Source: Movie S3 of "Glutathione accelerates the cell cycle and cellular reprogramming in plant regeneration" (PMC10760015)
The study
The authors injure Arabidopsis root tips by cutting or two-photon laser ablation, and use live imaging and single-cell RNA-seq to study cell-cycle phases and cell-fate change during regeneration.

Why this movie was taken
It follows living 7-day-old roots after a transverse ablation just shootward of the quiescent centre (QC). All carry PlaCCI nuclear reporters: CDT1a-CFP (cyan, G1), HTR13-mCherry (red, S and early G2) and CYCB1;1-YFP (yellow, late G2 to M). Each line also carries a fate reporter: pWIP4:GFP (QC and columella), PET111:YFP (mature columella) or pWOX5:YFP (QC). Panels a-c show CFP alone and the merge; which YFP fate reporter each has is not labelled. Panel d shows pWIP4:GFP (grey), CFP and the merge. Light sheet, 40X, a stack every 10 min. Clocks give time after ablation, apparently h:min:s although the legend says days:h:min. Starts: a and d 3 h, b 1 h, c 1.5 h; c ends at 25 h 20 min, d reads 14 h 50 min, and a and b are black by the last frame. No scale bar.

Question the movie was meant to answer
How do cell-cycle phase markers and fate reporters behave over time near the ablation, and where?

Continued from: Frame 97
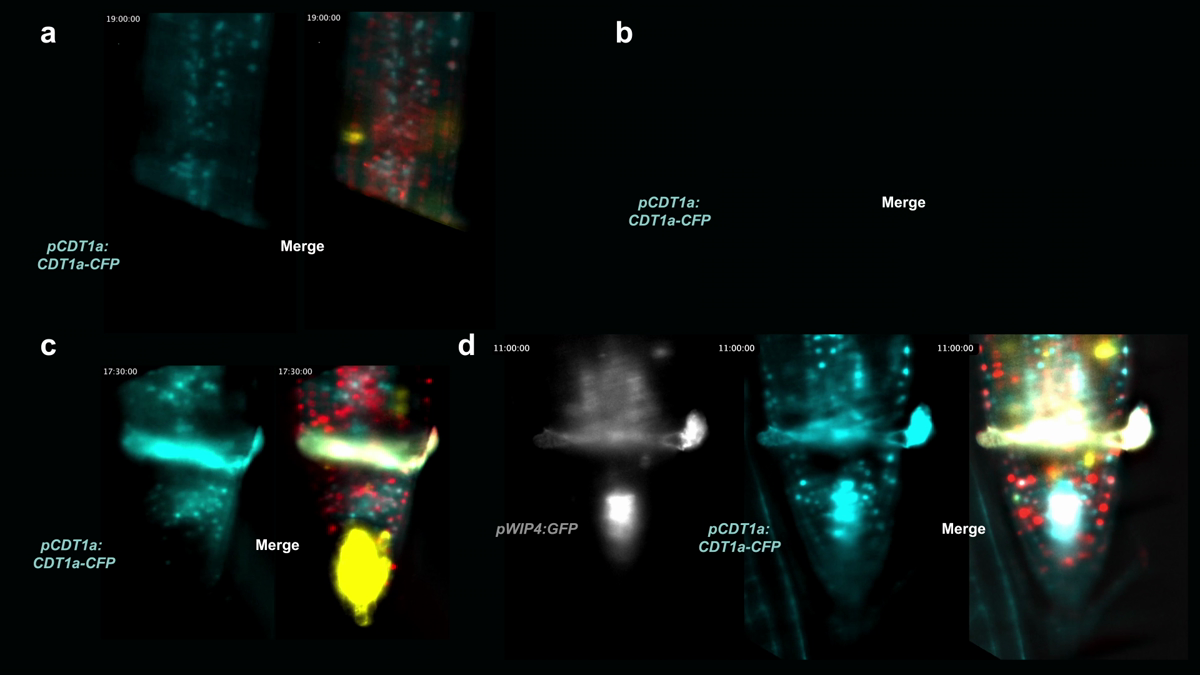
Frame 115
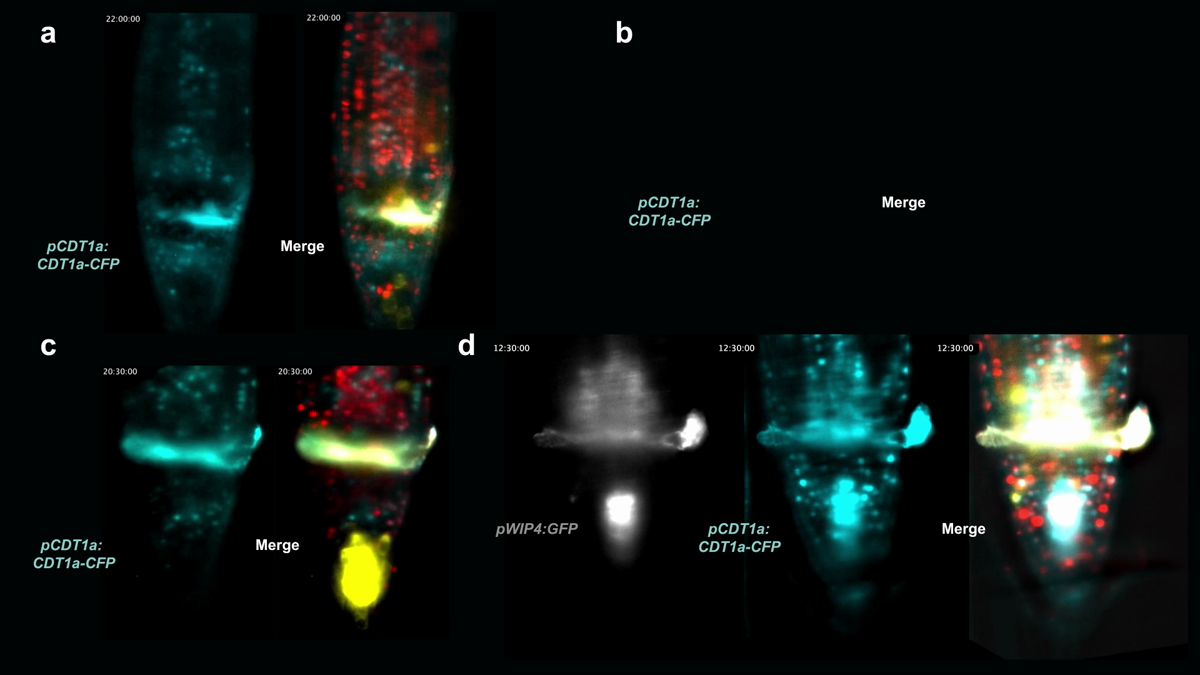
The shootward pWIP4 domain in d keeps strengthening, and its two flanking columns stay brighter than its centre, so new QC or columella-type identity is probably spreading in the tissue above the cut while the old domain remains below.

Cells on both sides of the wound are probably still passing through late G2 and mitosis, one at a time. In a, the compact YFP cell just rootward of the cut is bright at 19 h 30 min and gone ten minutes later. In d, YFP cells fade on one side of the root and others appear on the opposite side within 90 minutes. This turnover fits CYCB1;1 destruction at mitotic exit, though focus shifts could contribute. The shootward YFP patch in c brightens near 19:00 and then disappears, favouring CYCB1;1 over a lasting fate change.

In a, HTR13 nuclei increasingly fill the shootward files while rootward HTR13 does not rise, suggesting many cells above the cut are in S to early G2; a smaller set of CDT1a nuclei remains among the central files. The fluorescent wound band there narrows from spanning most of the root to little more than half of it after about 20 h 20 min, with HTR13 cells beside it, so living tissue may be closing around the debris. In c, the shootward G1 cluster sharpens again before dispersing. Rootward CDT1a thins too, but HTR13 and the wound dim alongside it.

The distal YFP domain in c shrinks further, to about half its starting area, while its core stays bright. In a, distal YFP resolves into rounded cells, consistent with columella expressing PET111.

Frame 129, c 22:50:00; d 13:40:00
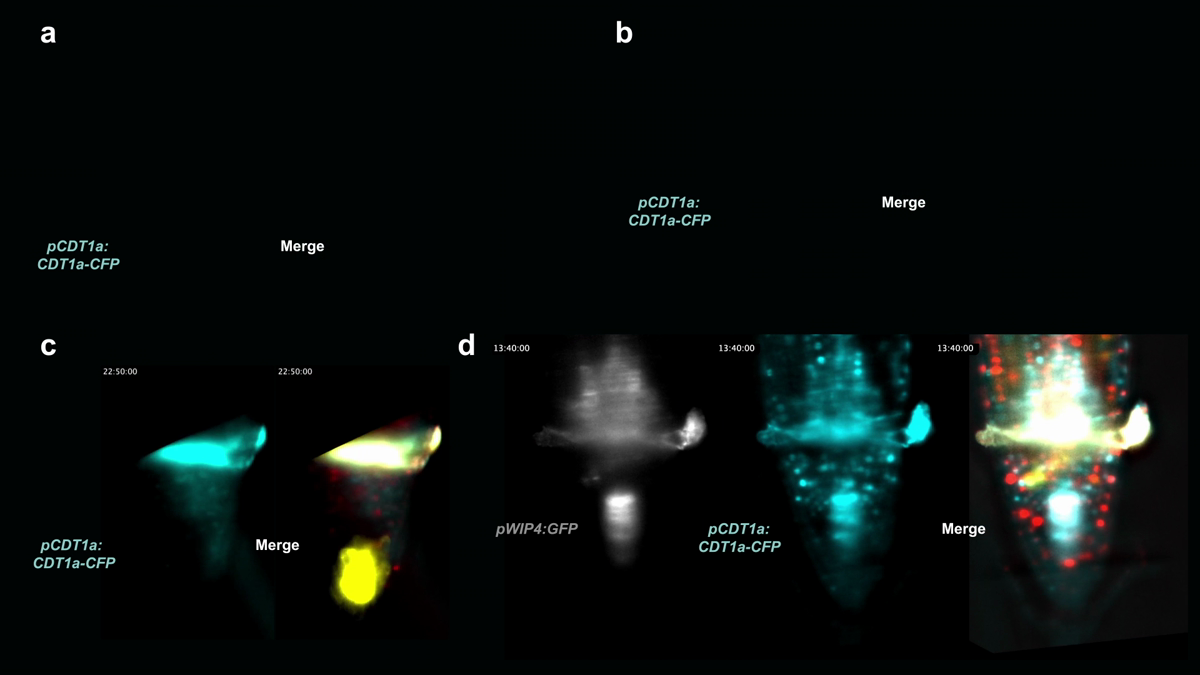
Cells in the gap between the wound and the old QC are probably still entering late G2 or mitosis in d. The earlier YFP cells on one flank give way to an elongated YFP patch just shootward of the brightest old pWIP4 cells, which emerges around 13:10 and strengthens by 13:40. Its late, local appearance fits CYCB1;1, and its faint echo in the GFP view is probably bleed-through. CDT1a (G1) and HTR13 nuclei still surround it, so these cells remain out of step.

The new pWIP4 domain shootward of the wound levels off near its highest strength around 12 h 50 min. It is now roughly six times brighter than at 5 h 40 min, with cell tiers and brighter flanking columns, and the old QC and columella tiers persist below.

In a, HTR13 stays dominant in the shootward files, with fewer CDT1a nuclei among them, until imaging ends at 24 h 10 min. A diffuse YFP zone on the wound's shootward face strengthens by 22 h 40 min and remains to the end. It could be early fate-reporter expression, but it merges with the wound's autofluorescence.

In c, both G1 and HTR13 nuclei are still present shootward at 22:30, and a compact YFP cell, probably CYCB1;1, stands out there at 22:40. Their loss afterwards comes from a clipped imaging volume, not a phase change. The distal YFP domain persists but has shrunk to about a third of its early area.

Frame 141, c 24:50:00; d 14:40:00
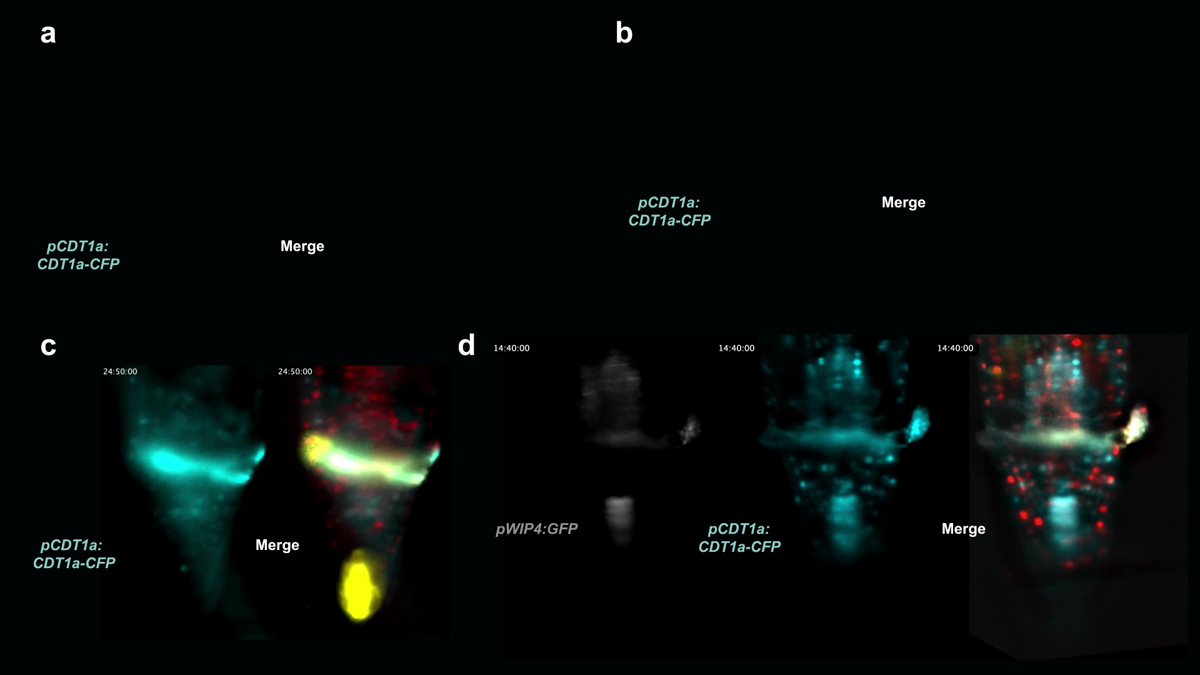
Cells in the gap between the wound and the old QC are dividing one at a time. In d, the elongated YFP patch condenses into a compact, rounded cell by 13:50, holds until 14:10, shrinks sharply by 14:20 and is gone by 14:40. Neighbouring HTR13 and CDT1a (G1) nuclei remain visible as it shrinks, so focus loss is an unlikely cause. This is the clearest sign so far of CYCB1;1 being destroyed at mitotic exit, although no daughter cells can be identified.

The old pWIP4 domain, the new shootward one and the wound all dim together from about 14:20, so signal is being lost and neither group of cells need be losing identity. The new domain stays strong until 14:10 and its tiers and flanking columns can still be seen at 14:30. As it fades, HTR13 nuclei emerge among G1 nuclei centrally above the cut, probably unmasked, so cells in more than one phase lie within or near the new domain.

In c, shootward tissue returns with many HTR13 nuclei and little distinct CDT1a, so the preceding loss was clipping. A YFP patch on one shootward flank of the wound becomes brighter and rounder by 24:50, possibly early fate-reporter expression, but the wound brightens too. The small distal YFP domain persists.

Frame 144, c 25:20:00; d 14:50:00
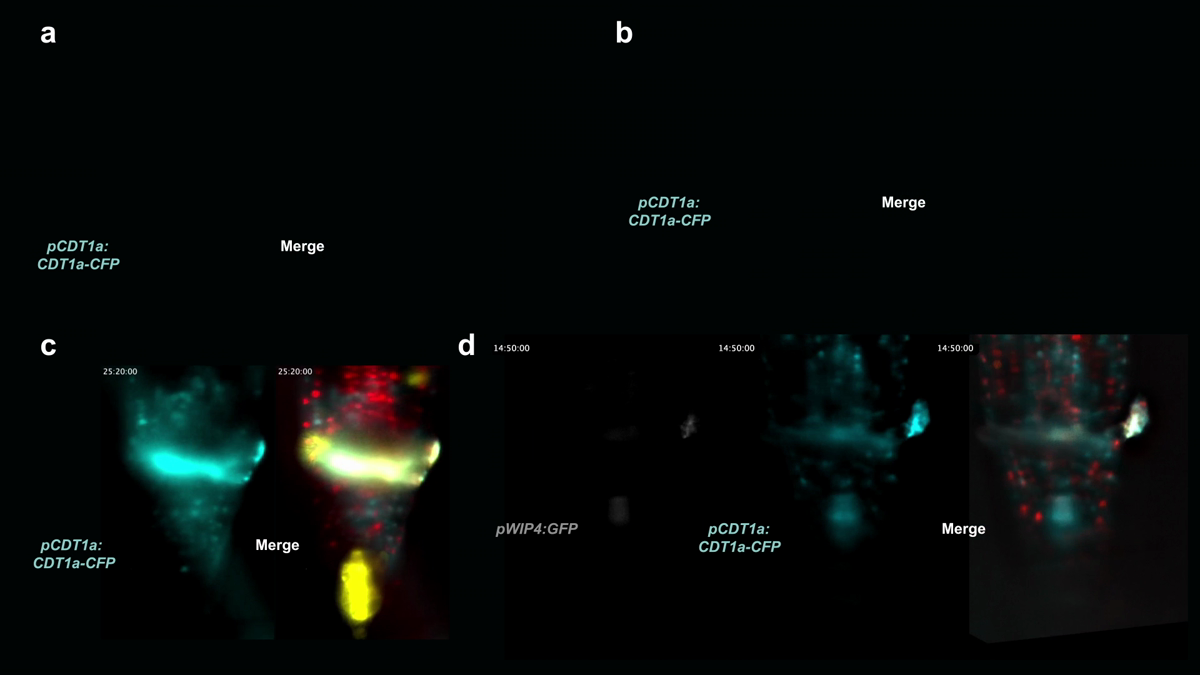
Cells shootward of the cut in c include many in S to early G2 a day after wounding. HTR13 nuclei sharpen and brighten there over 20 to 30 minutes, while distinct CDT1a nuclei stay sparse. CDT1a and HTR13 nuclei also resolve together rootward, so the tissue mostly came into better focus rather than changing phase, and G1 cells still occupy the old tip. The YFP patch on the wound's flank persists without clear growth, leaving early fate-reporter expression possible but unproven. Another patch appears farther shootward by 25:10, too briefly seen to tell CYCB1;1 from fate reporter. The distal YFP domain remains, small and steady.

In d, pWIP4, CDT1a and HTR13 all dim within ten minutes while their nuclei and tiers keep their places, so this is signal loss, not a shared phase exit or loss of identity. GFP above the cut is now too faint to read, so its disappearance says nothing about the new pWIP4 domain that had formed there. That domain and b's paired strands, probably pWOX5, remain the two strongest signs of new fate.

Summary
The root tip depends on a QC-centred stem cell niche. Ablation cut this niche off from the proliferating meristem, which must then rebuild a tip from remaining cells. At 1 to 3 h, CDT1a (G1) and HTR13 (S to early G2) nuclei were mixed on both sides of the wound, with G1 cells crowded just rootward of it. Shootward in b, detectable CDT1a nuclei fell from about 33 at 4 h 20 min to about a dozen by 9 h 20 min while HTR13 nuclei held at about 50 to 65; in a, HTR13 filled the shootward files by 22 h. Two shootward YFP strands in b, probably pWOX5, appeared at 5 to 6 h and formed compact domains by 12 h 20 min, while the old QC kept its signal. In d, pWIP4 signal rose in the tissue above the cut from about 6 to 7 h, reached about six times its starting level by 12 h 50 min and also formed two flanking columns, beside a persistent old domain. A probable CYCB1;1 cell in d condensed at 13 h 50 min and was gone by 14 h 40 min, suggesting individual, unsynchronised division. G1 cells remained rootward of the cut in c to 25 h 20 min, though the early band thinned.

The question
The movie answers partly. Shootward cells in b lose G1 signal between about 4 and 9 h, more than rootward cells do, and shootward HTR13 increases in a by 22 h. G1 cells persist rootward, and scattered cells on both sides probably reach late G2 or mitosis. New fate expression appears above the wound in two roots: paired domains, probably pWOX5, in b from 5 to 6 h among HTR13 nuclei, and pWIP4 in d from about 7 h, clear by 11 h. Possible new YFP near the wound in a and c is unproven. Drift, signal loss, bleed-through, wound autofluorescence, and YFP shared by CYCB1;1 and fate reporters prevent linking phase to fate in single cells or measuring G1 length.

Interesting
1. New signal in b and d arises as two strands flanking the centre rather than as one central spot. Regeneration might start in a ring of inner files, seen as two strands in section, perhaps where auxin collects. I am fairly sure of the pattern, less sure of its cause. Reconstruct full stacks, image an auxin reporter with pWOX5 in a different colour, and block auxin transport.

2. In c, the distal YFP domain loses about two thirds of its area between 1 h 30 min and 25 h 20 min, mostly after 14 h, while its core stays bright, and in a it weakens. Columella cells might be shed, or lose identity without renewal from the isolated niche. Confidence is moderate for the shrinkage, low for the cause because sections drift. Count labelled cells in full stacks beside uncut roots, with a viability dye.

3. The old QC's YFP in b persists beside the new domains until imaging ends at 13 h 50 min, and old and new pWIP4 domains coexist in d. New identity may not require loss of the old niche, although stable fluorescent protein could outlast transcription. Confidence in coexistence is moderate. Use a short-lived WOX5 reporter, or ablate the old QC too.

